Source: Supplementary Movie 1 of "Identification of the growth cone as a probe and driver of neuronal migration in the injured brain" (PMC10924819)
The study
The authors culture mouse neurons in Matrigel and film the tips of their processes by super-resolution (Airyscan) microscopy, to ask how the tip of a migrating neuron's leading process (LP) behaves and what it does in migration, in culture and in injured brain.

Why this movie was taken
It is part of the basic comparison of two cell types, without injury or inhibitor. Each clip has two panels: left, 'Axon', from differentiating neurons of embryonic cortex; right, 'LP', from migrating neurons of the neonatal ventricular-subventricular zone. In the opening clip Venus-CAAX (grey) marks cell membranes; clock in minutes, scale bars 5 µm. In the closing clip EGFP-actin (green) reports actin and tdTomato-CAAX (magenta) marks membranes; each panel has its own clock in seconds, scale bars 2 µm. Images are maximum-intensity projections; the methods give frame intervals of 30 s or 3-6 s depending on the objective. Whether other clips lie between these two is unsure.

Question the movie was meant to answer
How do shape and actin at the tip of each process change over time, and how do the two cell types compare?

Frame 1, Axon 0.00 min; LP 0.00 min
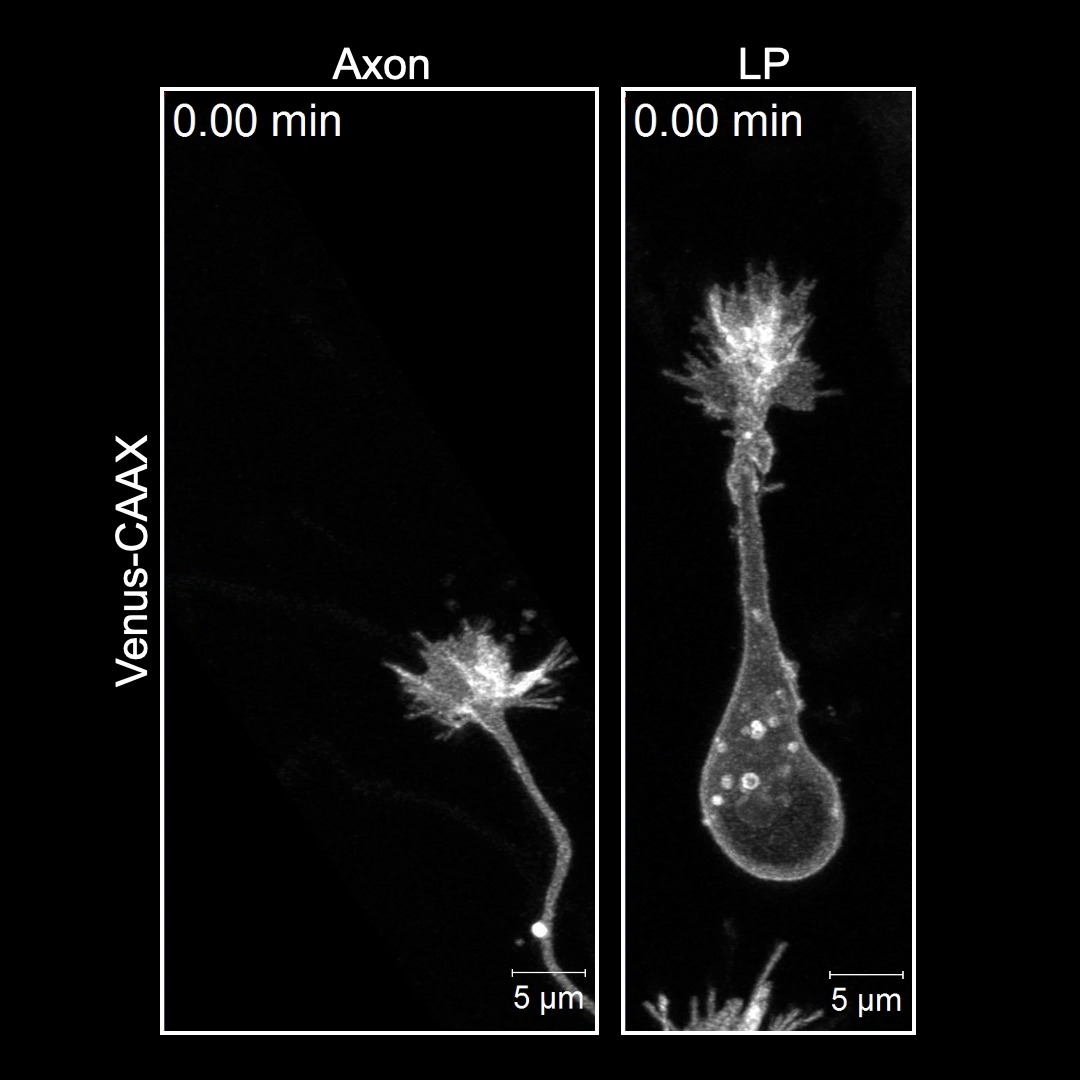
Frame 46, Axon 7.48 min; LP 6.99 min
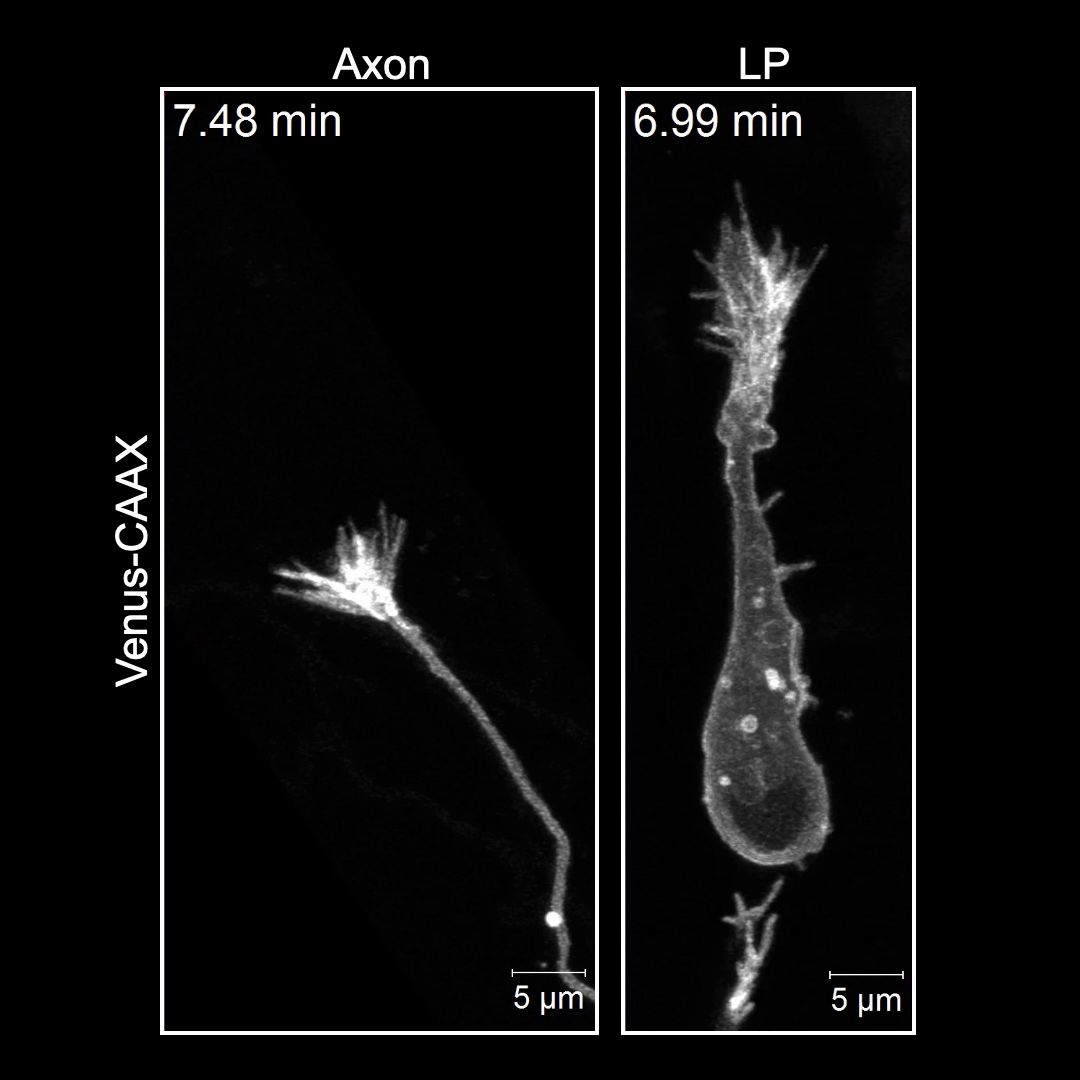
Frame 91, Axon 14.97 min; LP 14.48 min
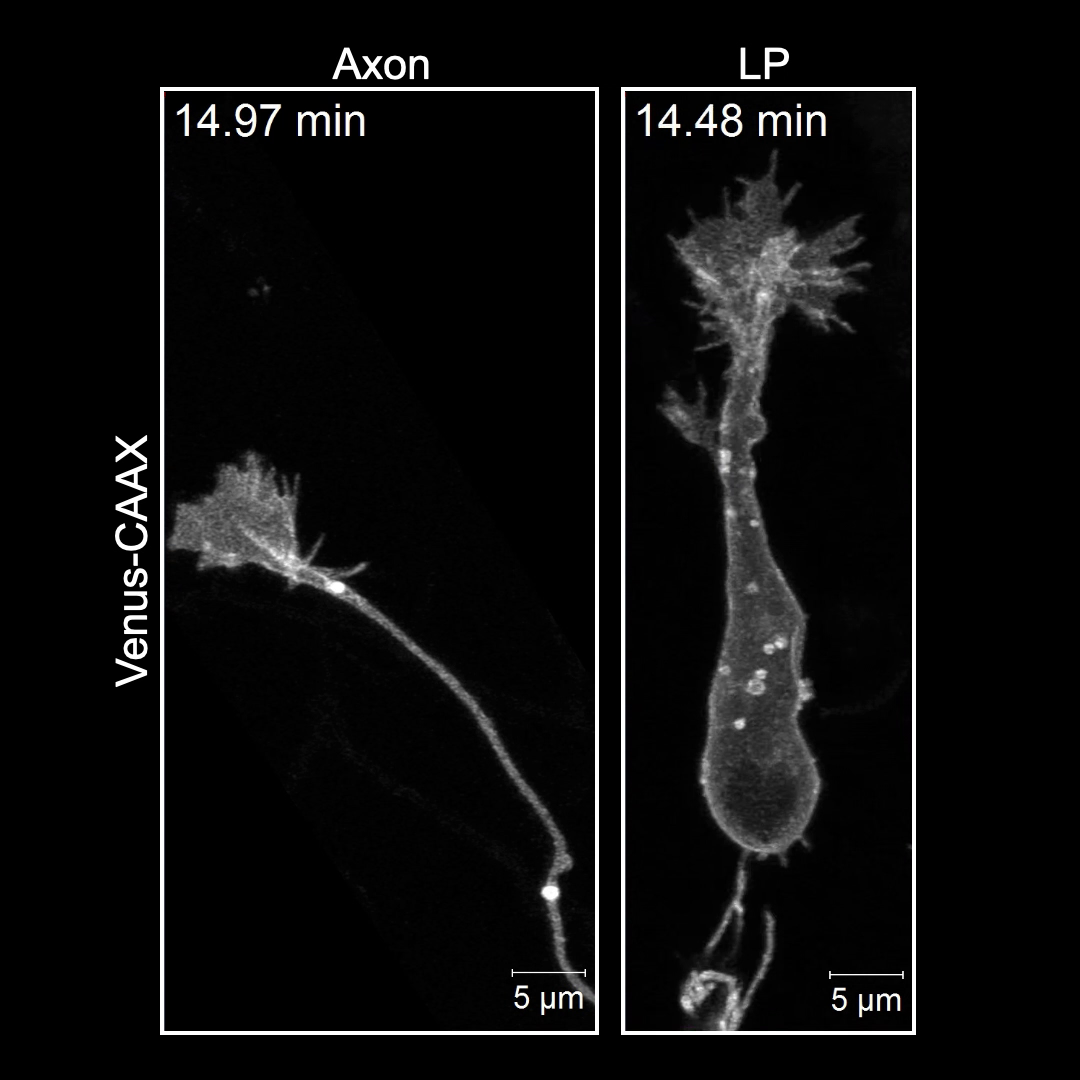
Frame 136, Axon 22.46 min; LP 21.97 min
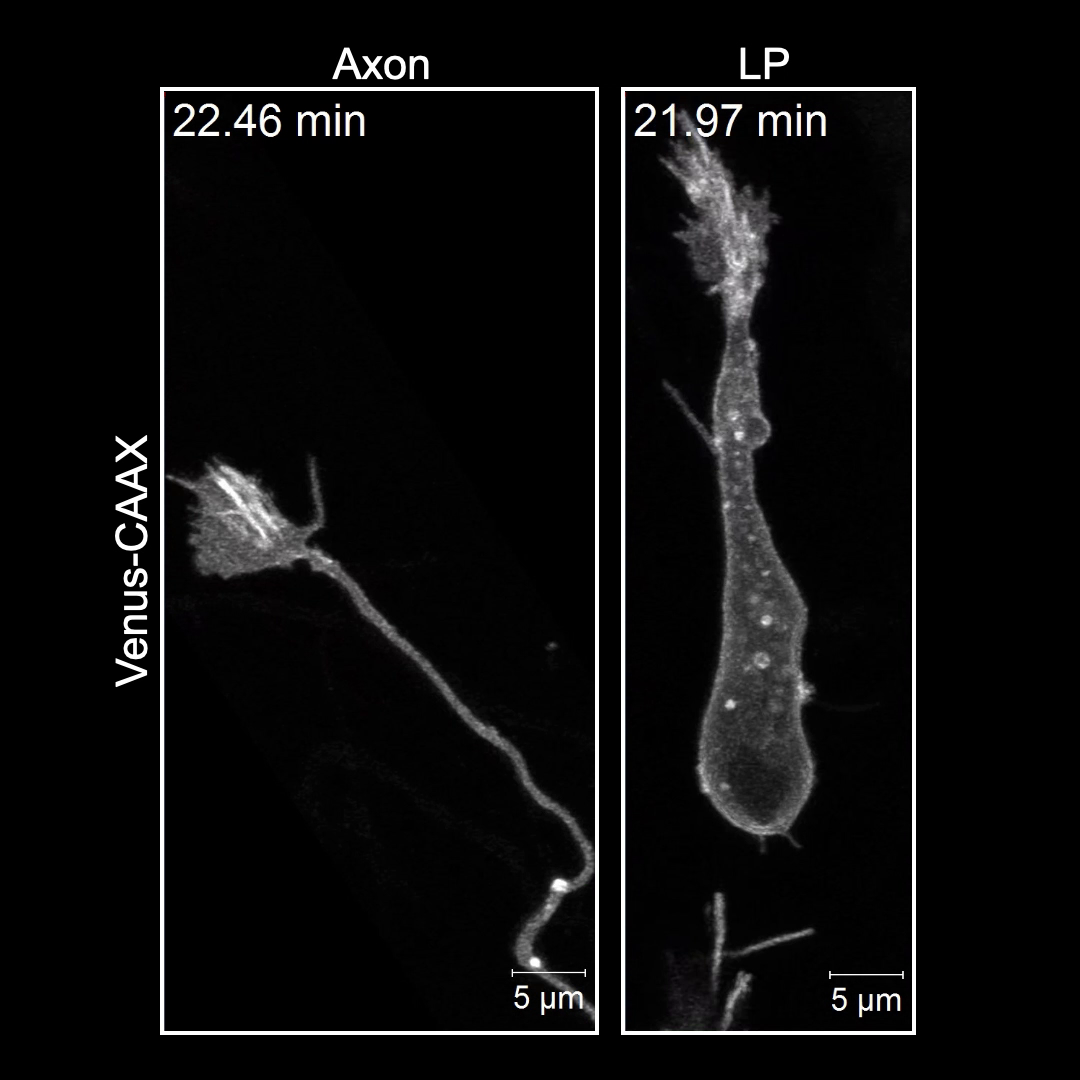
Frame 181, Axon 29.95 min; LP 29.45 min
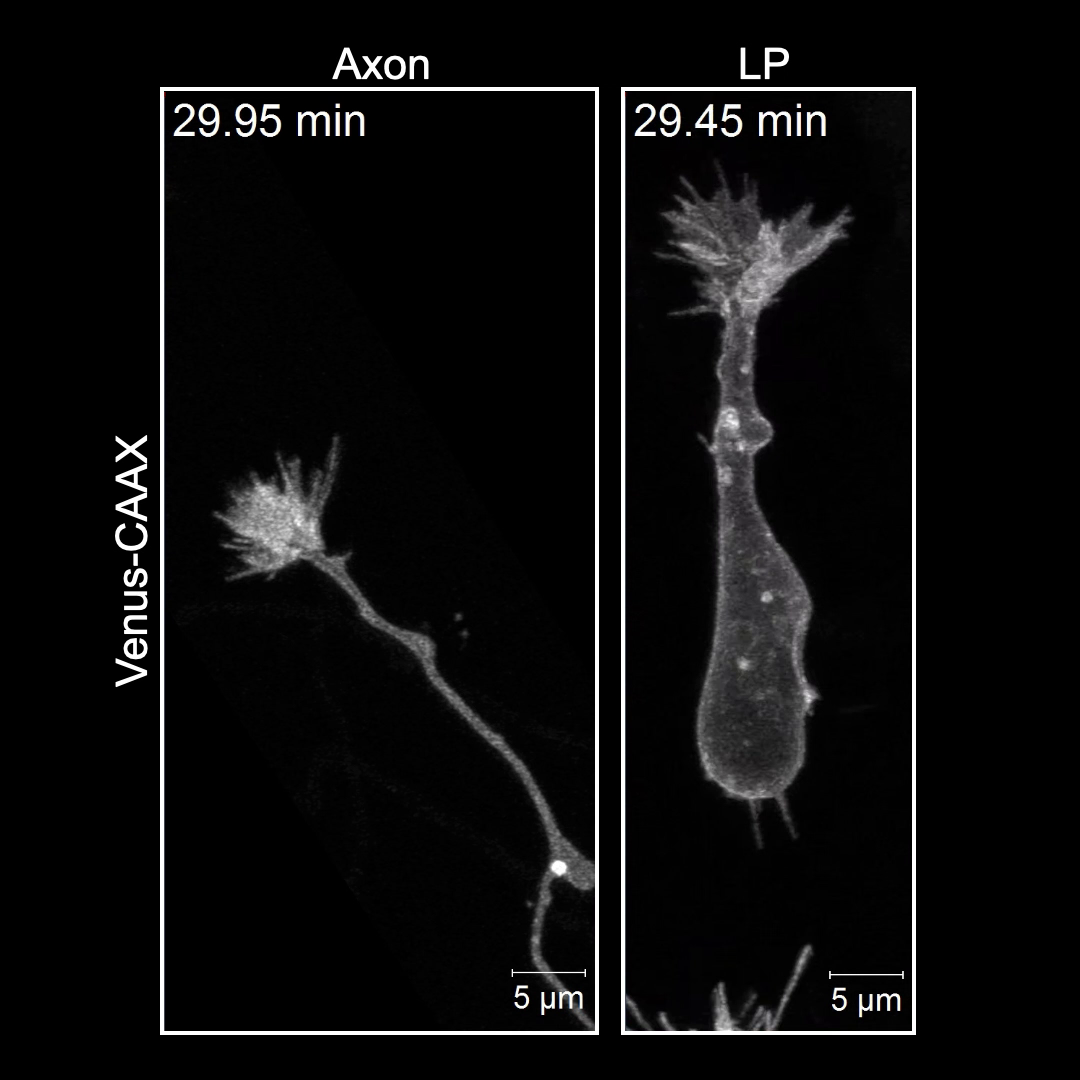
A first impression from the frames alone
The site left behind by the advancing tip keeps launching protrusions for about 25 min. Side protrusions appear at or next to the folded neck at about 1.5 min, strongly at 10-13 min, as a sheet at about 16.5 min, as a single filopodium at 21.5-22 min and as short spikes at about 27 min, at a nearly fixed gel position. Between episodes the membrane returns to folds or a stub. A place that has become shaft apparently keeps its ability to protrude. I infer that leftover adhesions, actin regulators or stored membrane act as a local memory, which could serve as a reserve tip for changing direction.

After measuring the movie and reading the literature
Neuron's old tip base regrows a side tip
In one filmed young mouse neuron, the spot at the tip's old base grew one long-lived, pulsing side tip for about 16 minutes and a few small spikes later, which resembles side branching already known in axons and in other migrating neurons and does not show a memory of the old tip.

A migrating neuron pulls itself along behind a growth-cone-like tip. The first reader saw the folded neck behind one tip send out side protrusions for about 25 min and proposed a local memory of the old tip.

The repeated launching did not survive. Of five listed appearances, the first is the trailing part of the tip itself, three are phases of one side growth cone present without a break from 8.0 to 24.5 min at three thresholds, and the last is small and mostly roots 3-4 um nearer the cell body. That leaves two launches, one strong and one weak, in one cell.

The place is right. The base of the tip sat at one position for 3 min and then lay about 5 um further forward; after a quiet 4-8 min the side growth cone arose at that old base. Left protrusions occur there in over half of later images and almost never nearer the soma. Frame drift is about 0.3 um.

A second cell, in Movie 2, first seemed to show three bouts. A fixed measure shows one right-side branch, present from 0.5 min to the end at two of three thresholds, and it began while the tip base was still there. A left branch at the same rows did start late, at 10.5 min. New side branches also started elsewhere on that shaft, and a faint process meets it at the branch site. A Movie 3 cell has a largely smooth shaft by eye, in conditions that differ.

Cause is untested. The channel shows membrane only. A fixed contact in the gel would look the same, since a neck bulge stayed put while the soma advanced about 6 um; so might a decline of protrusion with distance from the tip. A trade with the contracting tip was tested and not supported. The side branch never became the tip, so a reserve role was not seen.

The source paper prints both cells with their side branches visible but unmarked (Fig. 1b; Fig. 2c). Supplementary Fig. 1 plots protrusions within the growth cone, not along the shaft. Migrating interneurons form side branches lasting about 29 min, and in axons paused points hold remnants that precede branches.

What remains is a modest new case of a known kind: in one cell of this type, a side growth cone arose at the tip's measured former base. A decisive test maps side-branch onsets against past tip positions in many cells, with the gel imaged.

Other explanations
(1) Fixed external cue or contact at the spot, about 0.3. For: the bulge stays put while the soma advances; a second small persistent patch lies where a faint fibre meets the cell; in Movie 2 a faint process meets the shaft at the branch site. Against: no object is seen at the left neck site; unlabelled gel is invisible. (2) Protrusion simply declines with distance from the tip, about 0.25. For: left occupancy falls 55-58, 34, 19, 6, 0%. Against: strong left-right asymmetry and the quiet 4-8 min. (3) Membrane or actin handed back from a contracting tip, about 0.1. For: neck signal rises 53 to 90 while the tip shrinks from 71 to about 41 um2 by 10-12 min. Against: no anticorrelation; Spearman -0.17, circular-shift p 0.29 with the rolling reference, and +0.19, p 0.63 with the fixed reference. (4) Artefact, under 0.03: the branch is plain in raw images, threshold-independent, and drift is about 0.3 um.

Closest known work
Nearest opened: PMC7642122: migrating MGE interneurons form interstitial side branches from the leading process, 1.18 per h, lasting 28.8 min in controls. Same: migrating neuron, leading process, transient side branch. Differs: other cell type, coarser imaging, no link to the tip's former position in passages read. PMC8440873 (opened): review; paused axon points contain growth cone remnants that act as precursors for branch sites, citing Szebenyi 1998. Same: former tip site becomes a protrusion site. Differs: axons, branches. PMC6793021 (Szebenyi 1998; tried, not available; title known from the reference list in a check: interstitial branches develop from active regions demarcated by the primary growth cone during pausing). PMC11412908 (opened): growth cones rarely form anew along control MGE leading processes. PMC8714070 (opened): branches from lamellipodia or tip splitting collapse soon, those from filopodia persist; hippocampal neurons. Left as new: only that, in 1 V-SVZ migrating neuron, a side growth cone arose at the tip's measured former base.

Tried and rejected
A large opening merged fan and shaft. A rolling reference absorbed long-lived branches and split them into false bouts, in Movie 1 and again in Movie 2; fixed references corrected both. My first report's statement that the Movie 2 cell was better evidence for recurrence, with three bouts, is withdrawn. Tip-versus-side competition was tested twice and not supported. The right-side fixed-reference area carries a constant 6.2 um2 offset, so only its changes count. Tip area is cut at the clock text, so late tip values are lower bounds. The Movie 2 tip-base measure is noisy (one stray value at 16 min, none at several times).

